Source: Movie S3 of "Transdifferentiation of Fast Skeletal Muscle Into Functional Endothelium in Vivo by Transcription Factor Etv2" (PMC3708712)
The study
The authors use transgenic zebrafish embryos in which heat shock switches on the transcription factor Etv2, a regulator of blood vessel development, throughout the body (hsp70l:etv2, fused to mCherry). They test how cells of the trunk respond to it.

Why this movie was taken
It is a high-magnification, single-cell view accompanying a confocal time-lapse of the trunk of a living triple transgenic embryo (mylpfa:mRFP / hsp70l:etv2 / kdrl:GFP), heat shocked at 24 h post-fertilisation. Red is mylpfa:mRFP, a fast skeletal muscle fibre reporter; Etv2-mCherry, which is nuclear, can also appear in red. Green is kdrl:GFP, a reporter of a VEGF receptor gene that normally marks blood vessel endothelium. Single panel, with no printed clock, labels or scale bar in the frames seen. The associated trunk imaging began 8 h after heat shock and ran to 22 h after it; the exact span and frame interval of this clip are not stated. Which structure is the cell of interest is not marked.

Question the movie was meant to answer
After a pulse of Etv2, what happens over time to reporter expression and shape in an individual fast muscle fibre?

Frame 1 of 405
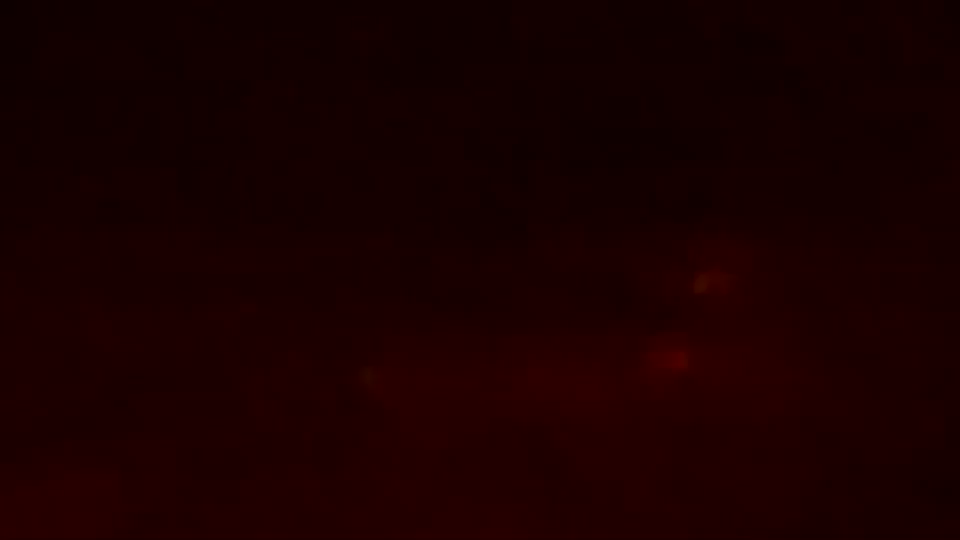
Fast skeletal muscle fibres fill most of the zebrafish trunk myotome. Each is a long, multinucleate cell that spans its somite and is anchored at both ends, and it is packed with contractile proteins such as the myosin light chain encoded by mylpfa. Such a fibre is normally post-mitotic and keeps vascular genes like kdrl silent. Etv2 is an ETS-family factor that, in the early embryo, pushes mesodermal progenitors into the endothelial and blood lineages, partly by activating genes such as kdrl. The heat-shock pulse forces Etv2 into cells that have already differentiated, asking whether a committed fibre can switch on a vascular gene, lose its muscle programme and give up its fibre shape.

At this point the tissue gives mostly weak, diffuse mRFP/mCherry-channel signal, with a faint elongated band that is probably part of a fibre lying along its long axis. Two compact brighter spots could be Etv2-mCherry nuclei or concentrated mRFP; the shared channel cannot separate them. kdrl:GFP is almost absent, with at most a trace at a few small spots, so no fibre shows clear vascular reporter expression yet. The frame is so dim that the low signal cannot be taken as low expression, and no fibre outline can be traced with confidence.

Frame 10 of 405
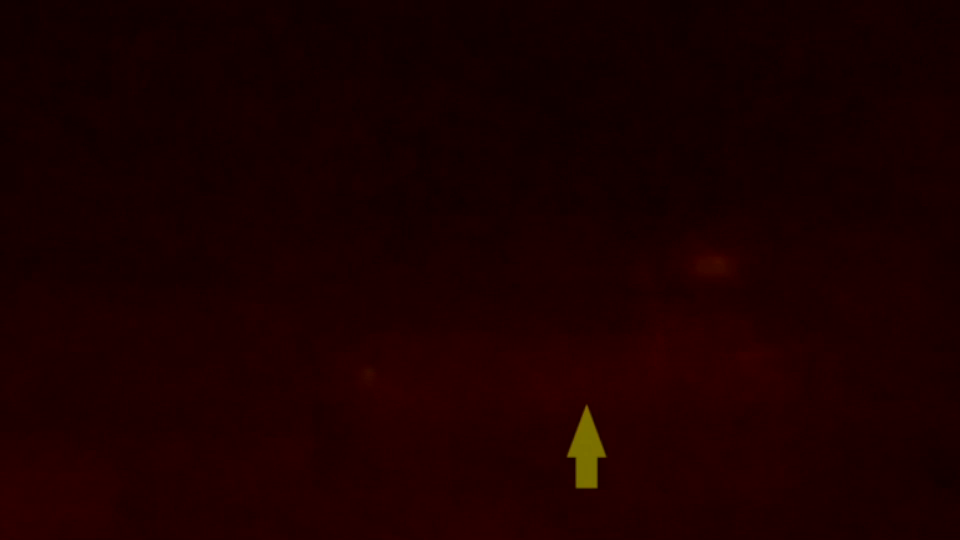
The fibre has not visibly begun a vascular response. The authors' arrow now singles out the faint elongated band as the cell to follow, which supports the earlier reading that it is a muscle fibre. Its weak mRFP/mCherry-channel signal still runs along the band with no detectable kdrl:GFP, and the band keeps its length, so there is no sign of shortening or retraction.

The one real change is sudden. The compact spot on the band is lost between one time point and the next, leaving diffuse signal, while the neighbouring spot shifts slightly and looks different. Nuclear Etv2-mCherry in the companion heat-shocked trunk movie fades over several time points rather than all at once, so loss in one step was more probably a small shift in focus or tissue position, or a small cell or debris moving away. It is not evidence that Etv2 or the muscle programme has been lost.

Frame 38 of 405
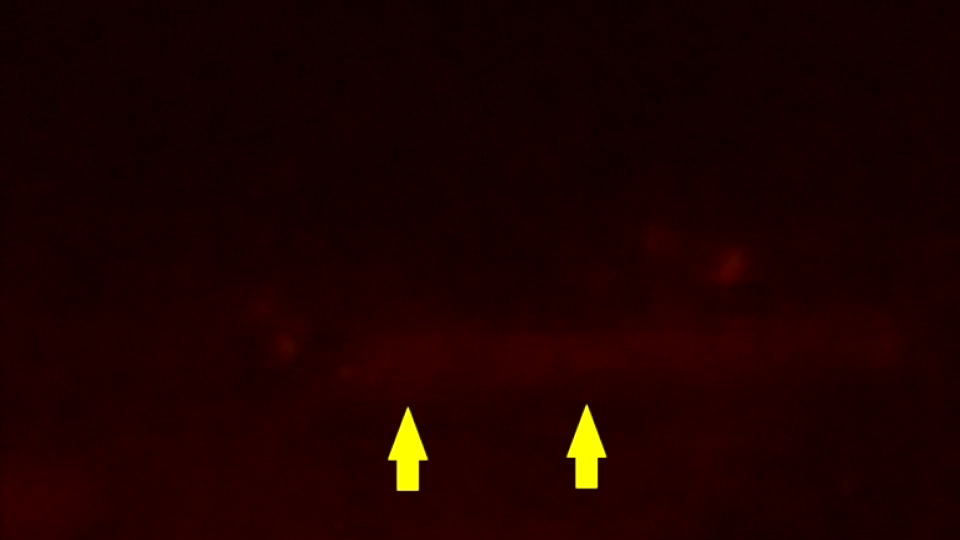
The marked fibre still looks like committed fast muscle. It now stands out as a straight, elongated band with a clearer edge, and the mRFP/mCherry-channel signal along it is slightly stronger, with no detectable kdrl:GFP. The fibre may still be making or maturing mylpfa-driven mRFP, which is long-lived, so it would report past muscle transcription even if Etv2 had begun to repress the gene. Better focus could also explain the gain. A second arrow now points to the same band, but whether it marks one fibre or two overlapping ones cannot be resolved.

The small spot at one end is lost between two time points, as two faint spots appear just beyond that end. Refocusing or a moving small cell or debris would explain this better than fibre remodelling, because the band itself remains long and unbroken, with no sign of retraction or rounding.

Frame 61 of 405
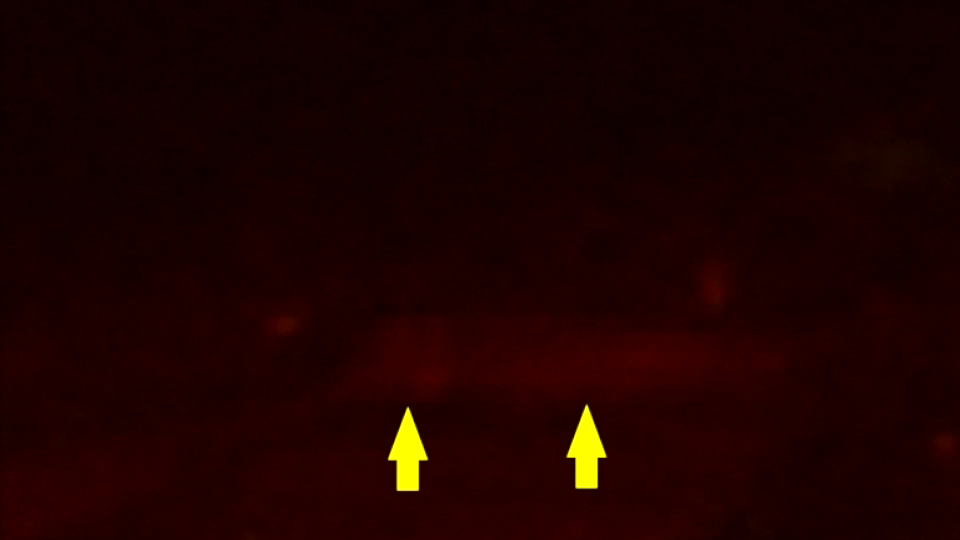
The marked muscle cell is still expressing its muscle reporter, but its outline may be starting to change. The end that tapered furthest along the body axis has faded, so the visible band is shorter than before, while its middle is slightly broader and brighter in the mRFP/mCherry channel. If real, this could be early detachment of the fibre from its somite boundary, with cytoplasm drawn into a thicker body. A tilted fibre sliding partly out of the focal plane would look the same, and the nearby spots still jump between time points, so retraction is not established.

The signal now forms a patch above the first arrow and a longer stretch above the second, with a slightly dimmer zone between. This makes two adjacent or overlapping fibres more plausible, though uneven mRFP within one fibre remains possible.

A very faint, persistent kdrl:GFP haze has appeared in tissue away from the band, perhaps in another responding cell or a vessel. The marked band itself shows no clear kdrl activation.

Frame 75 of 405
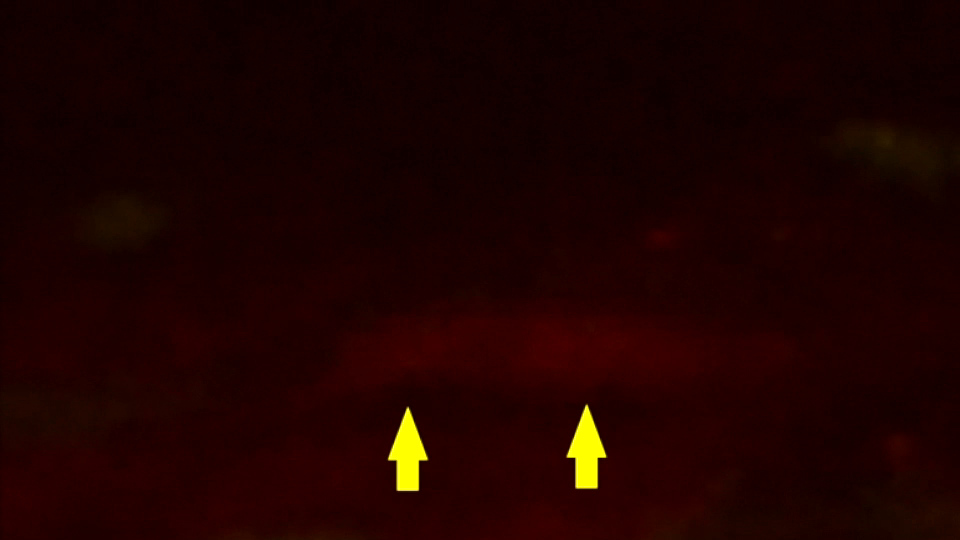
Cells around the marked fibre are probably starting to switch on kdrl, while the fibre itself still shows only its muscle reporter. The faint kdrl:GFP haze noted earlier has become a distinct patch, and a second patch has appeared on the same flank of the fibre but toward its other end, with weaker haze deeper in the myotome. Both patches also register faintly in the mRFP/mCherry channel; this could be muscle reporter or Etv2, but GFP itself may be shown partly in that channel, so it does not prove that they are muscle. Overlap in depth or pigment-cell autofluorescence remain possible. The second patch appears between two time points, which could be early GFP accumulation crossing the detection limit or a cell moving into focus.

The marked band keeps roughly its length and tapered ends, giving no further support to retraction. Its middle is now more continuous, which weakens the two-fibre reading without excluding it. The lack of GFP there suggests that fibres may respond at different times, but not that this one is resistant.

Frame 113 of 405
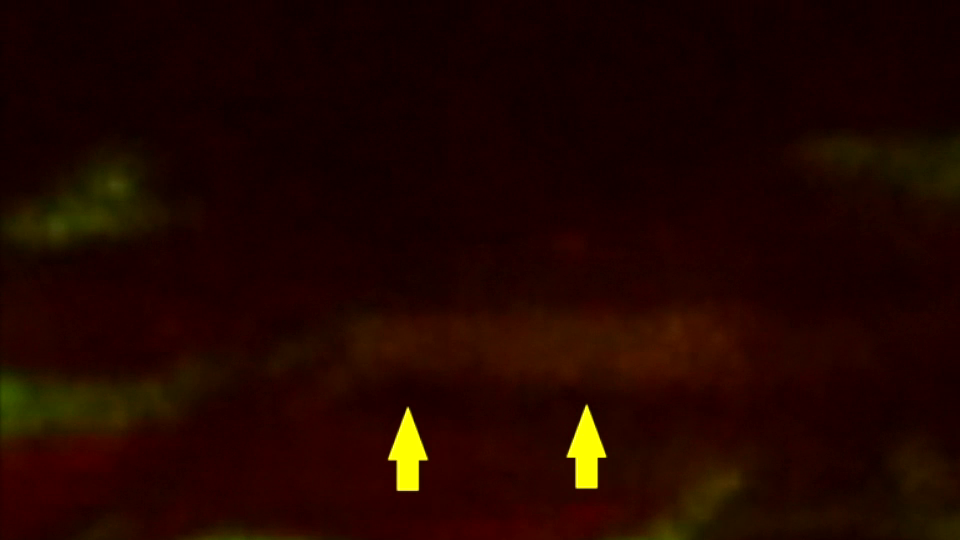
The marked fibre has begun to switch on kdrl while still carrying its muscle reporter. kdrl:GFP first rises above background at about frame 84 and then climbs at each of the next three time points, overlapping the mRFP/mCherry signal along most of the band, where at the previous note there was only muscle reporter. A graded climb is what GFP synthesis and maturation would give, and is harder to explain by a single focus jump. The muscle signal has not fallen, so Etv2 may have opened a vascular gene in a differentiated fibre before long-lived mRFP could be lost, giving a mixed state rather than a completed switch. GFP from a cell above or below remains possible, but the signal follows the band's outline. The fibre is still long and straight, with no rounding, so reporter activation precedes any clear shape change.

Neighbouring cells show stronger kdrl:GFP. One sends a thin, faint extension toward the fibre's end, and another changes from compact to lobed; they could be responding muscle cells or endothelium.

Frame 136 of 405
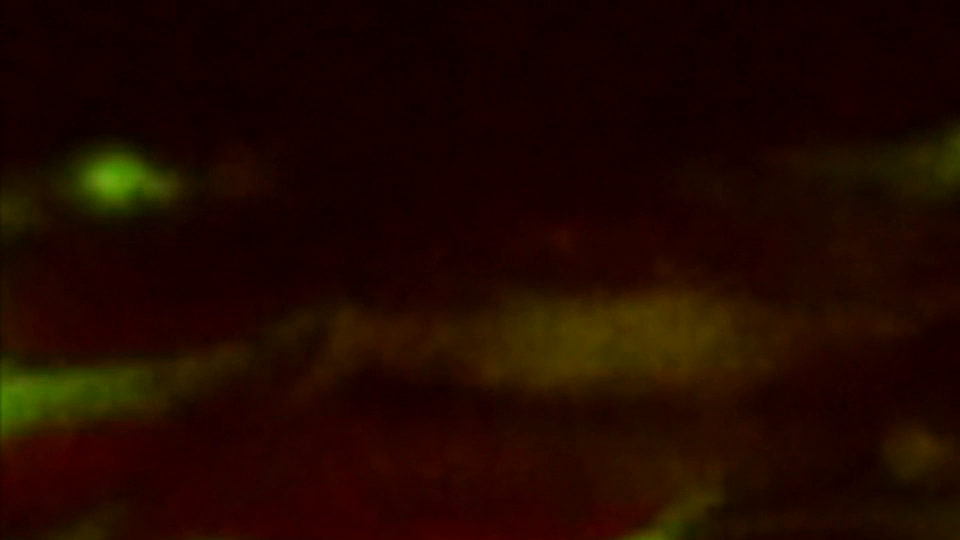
The marked fibre is strengthening its vascular response and may be starting to change shape. kdrl:GFP rises over at least two time points, most strongly in the half that the second arrow marked, where it now roughly matches the persisting mRFP/mCherry signal. This fits continued GFP build-up after Etv2 activation alongside long-lived muscle reporter. The same stretch has become broader, while the rest stays narrow and mostly mRFP-positive, so cytoplasm may be gathering into a thicker body as the contractile scaffold loosens. Faint tapered signal still continues at both ends, so detachment is not shown.

Freely diffusing GFP should even out within one fibre, so this unequal mix revives the two-fibre reading that I had called weakened, with one cell responding sooner. Tilt or an overlapping cell could also contribute.

One kdrl:GFP-positive neighbour has condensed into a bright, compact body. The other's thin extension now nearly meets the fibre's slightly forked end, but contact cannot be resolved.

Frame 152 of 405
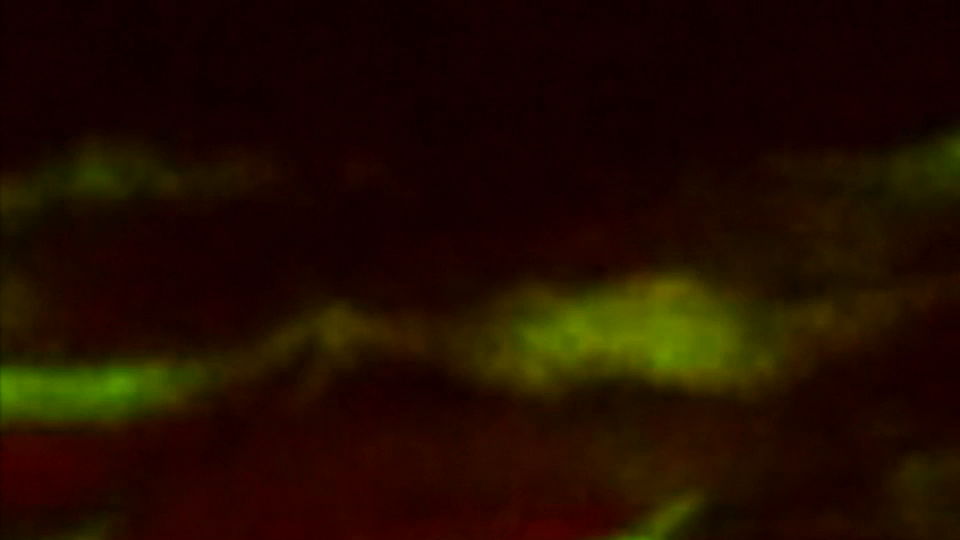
The marked fibre is building up its vascular reporter and losing its straight muscle outline. kdrl:GFP rises at each of the last two time points and now outweighs mRFP/mCherry in the core of the swollen middle, while the edges and tapered ends stay mixed. Because mRFP persists there, the shift comes mainly from GFP gain and does not show that mylpfa has been shut off. The body has become an uneven spindle with a narrow neck on one side, as expected if cytoplasm gathers while the ordered contractile lattice probably loosens. Tails still extend both ways, so detachment is not shown, and the greener body keeps a second, overlapping cell possible.

The forked end now looks almost continuous with the kdrl:GFP-positive neighbour's process, but a junction cannot be resolved.

The compact neighbour dims to a faint streak in one time point, too much for normal GFP turnover, so it probably left the focal plane or spread out; its earlier condensation was not a lasting state.

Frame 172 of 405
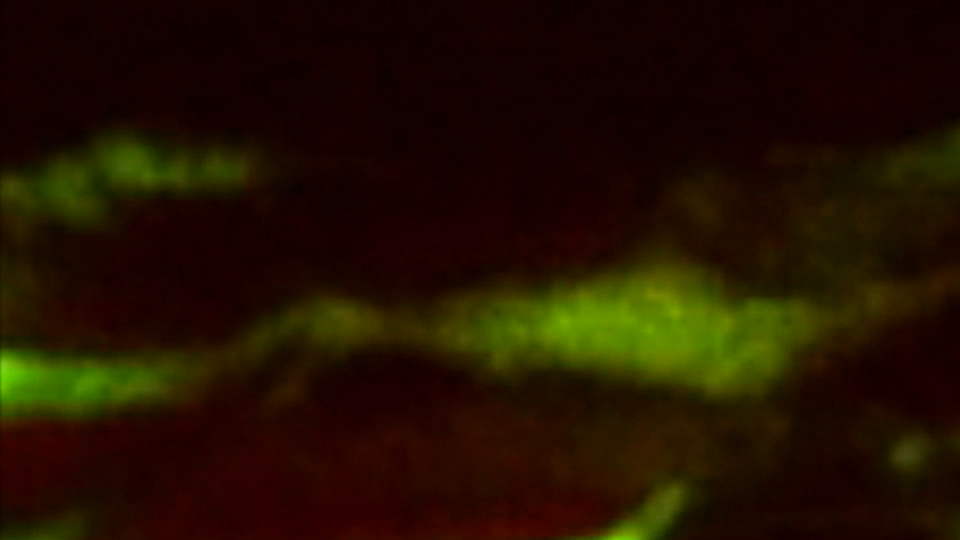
The marked fibre is moving further into a mixed muscle-vascular state and is becoming irregular rather than simply shortening. kdrl:GFP rises through the thick body and spreads toward its far end. This more even GFP weakens the second-cell reading, though overlap remains possible. The mRFP/mCherry signal in the body is still stronger than in neighbouring cells of the same GFP brightness, so the shift reflects GFP gain rather than loss of the muscle reporter.

The smooth spindle becomes angular in steps, with a blunt peak on one flank and a squared shoulder beside the far tail. Over that far flank a faint veil of signal spreads outward toward the next cell, probably the first broad, thin protrusion, although an overlapping cell could look the same. The cortex is probably reshaping as sarcomeric order weakens, although myofibrils are not visible here. Both tails persist, so detachment is still not shown. The forked end now forms a smoother arch that runs without a break into the kdrl:GFP-positive neighbour's process, but fusion or a junction cannot be inferred.

A neighbour across the myotome brightens and becomes lobed in one time point, so remodelling or refocusing is likelier than new GFP synthesis alone.

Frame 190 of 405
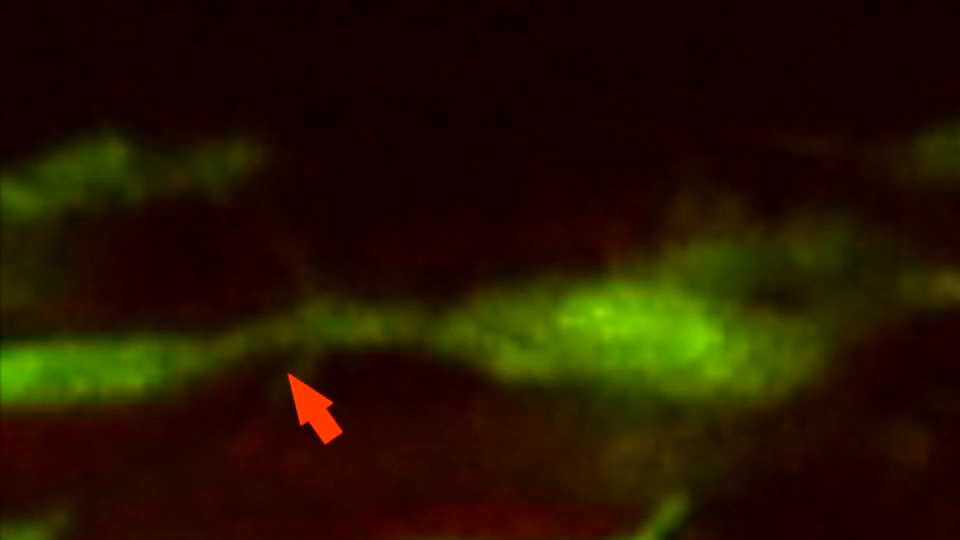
The marked fibre is strengthening its vascular reporter and extending irregular processes, consistent with a shift from muscle architecture toward endothelial-like shape. kdrl:GFP intensifies in the core of the body, and the mRFP/mCherry signal in excess of what other cells of similar GFP brightness show drops by about half, the first sign that the muscle reporter itself may be fading or being diluted. The blunt flank peak gives way to a fuzzy margin, while the faint veil beyond the far shoulder condenses into a broad lobe. Actin-driven protrusion could produce this as sarcomeres loosen, but an overlapping cell could too.

The new arrow marks where the fibre's narrow end meets the neighbour's process. There, a bright knob is first set off by a dimmer stretch, then joins a smoother strand containing more kdrl:GFP, and the small lower fork persists faintly. The knob also sends a second, very faint thread toward the neighbour on the other side of the gap, so the cell now reaches toward two partners at once. The cells may be making contact, but the strands could also be overlap, and neither a junction nor fusion is resolved.

The far tail is dim close to the body but still joins it through the faint lobe, so detachment is not shown.

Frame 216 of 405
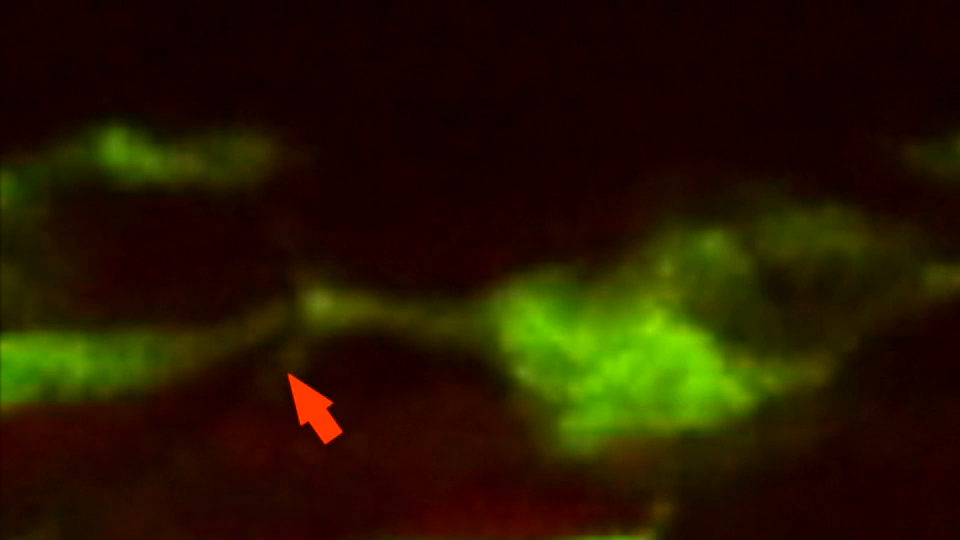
The marked fibre has largely given up its spindle shape and is gathering into a compact, irregular body with processes. kdrl:GFP now fills that body brightly. The mRFP/mCherry signal there no longer exceeds that seen in other cells of the same GFP brightness, whereas unconverted muscle deeper in the tissue keeps its reporter, so bleaching is an unlikely cause. The cell has probably lost much of its mRFP as it changed shape, as expected if the muscle genes are shut down and the protein turns over; dilution or a changed focal plane could contribute, and a small remnant would be hidden under the bright GFP. In other zebrafish work, etv2 overexpression strongly reduces myod, myf5 and myog [PMC7271194], which makes loss of the muscle programme plausible.

The body first broadens, then in one time point becomes angular and lobed, with a steep shoulder where the neck joins. Such a change suggests cortical actomyosin reshaping a cell no longer held straight by its myofibrils, though refocusing may contribute.

The neck thins to a cord ending in a small knob. Its strand to the lower neighbour dims but stays unbroken, and the fainter thread toward the upper neighbour persists, so both contacts have now lasted several time points.

Beyond the body, the faint lobe and a thin lower process partly surround a dark space. This could be a gap between protrusions or an overlapping cell, and is not evidence of a vessel lumen.

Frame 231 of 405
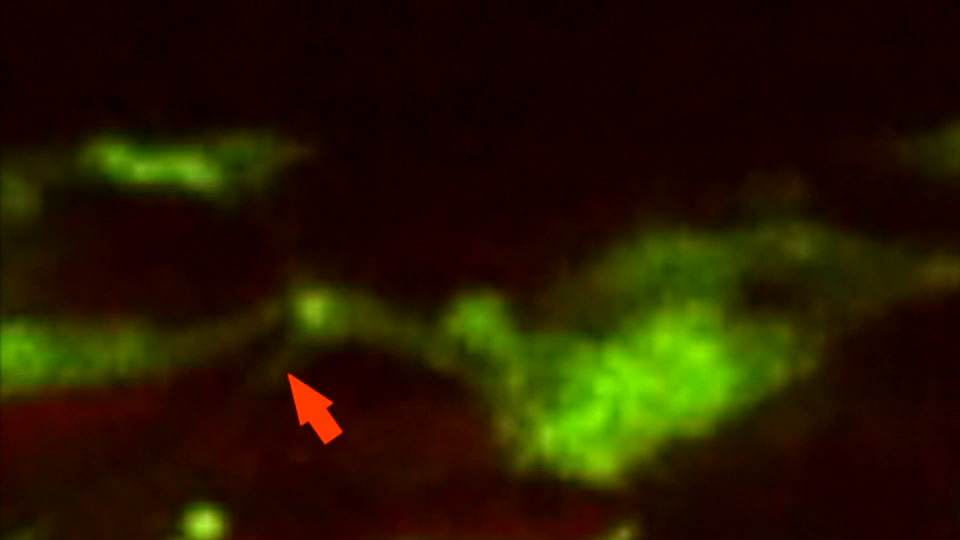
The marked cell keeps remodelling its body and processes now that it is no longer fibre-shaped, with kdrl:GFP still strong. Over two time points, a rounded, GFP-rich swelling first appears where the neck meets the body. The dense cytoplasm then shifts away from it into an oblique mass, leaving a paler zone with a ragged edge. Local cortical contraction pushing cytoplasm into a weaker region could produce this bead-like bulge, as could a bleb or varicosity on a retracting process; a separate overlapping cell remains possible. The cell is therefore redistributing its contents, not simply compacting.

The knob at the arrow becomes rounder and brighter. A thin, dim strand still links it to the lower neighbour's process and a fainter thread points to the upper one, but stable contact is not shown. The upper lobe gains kdrl:GFP while the dark space narrows, favouring a changing gap between protrusions over a lumen.

A small, bright, kdrl:GFP-positive sphere enters from below. In the companion heat-shocked trunk movie, existing intersegmental vessels break up into just such small GFP-positive beads, while in the control without heat shock they stay intact, so this may be a fragment of a native vessel; a rounded converted cell is also possible.

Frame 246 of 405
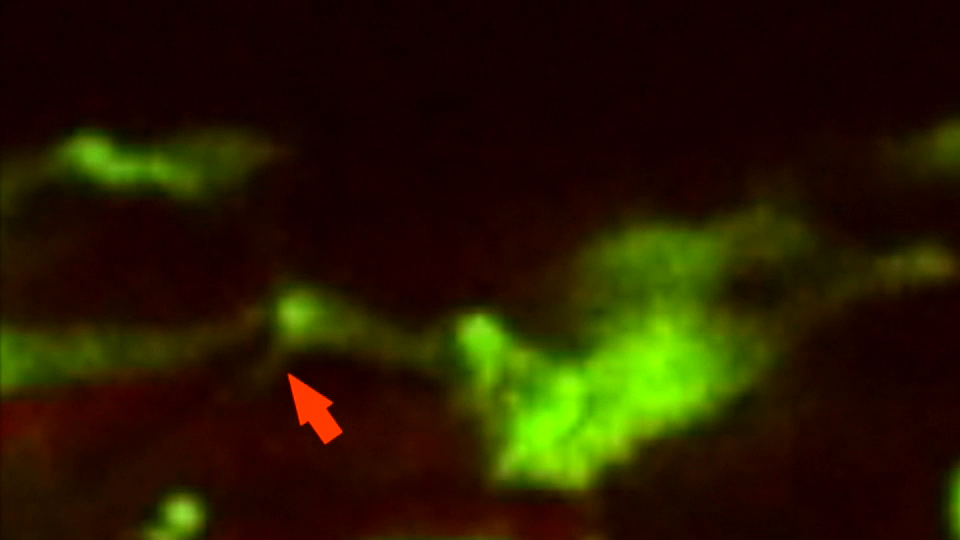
The converted fibre is still moving its cytoplasm around, and its body is becoming more branched rather than rounding up. In the first step, the swelling at the neck stretches into a GFP-rich arm continuous with the body, so it is probably part of this cell, not a separate one. In the next step, the arm's tip condenses into a bright bead, while the body takes on a V shape with a blunt lower end. Cycles of local cortical contraction and protrusion, probably actomyosin-driven in a cell no longer braced by myofibrils, would explain this alternation.

The upper lobe reconnects broadly with the body while its link to the far tail thins, which opens the dark space outward. This further weakens the lumen idea, though focus may contribute.

The knob at the arrow enlarges and gains kdrl:GFP. Its small shift is shared by nearby cells, so it is probably tissue drift, and the thin strand to the lower neighbour and the fainter thread to the upper one both persist.

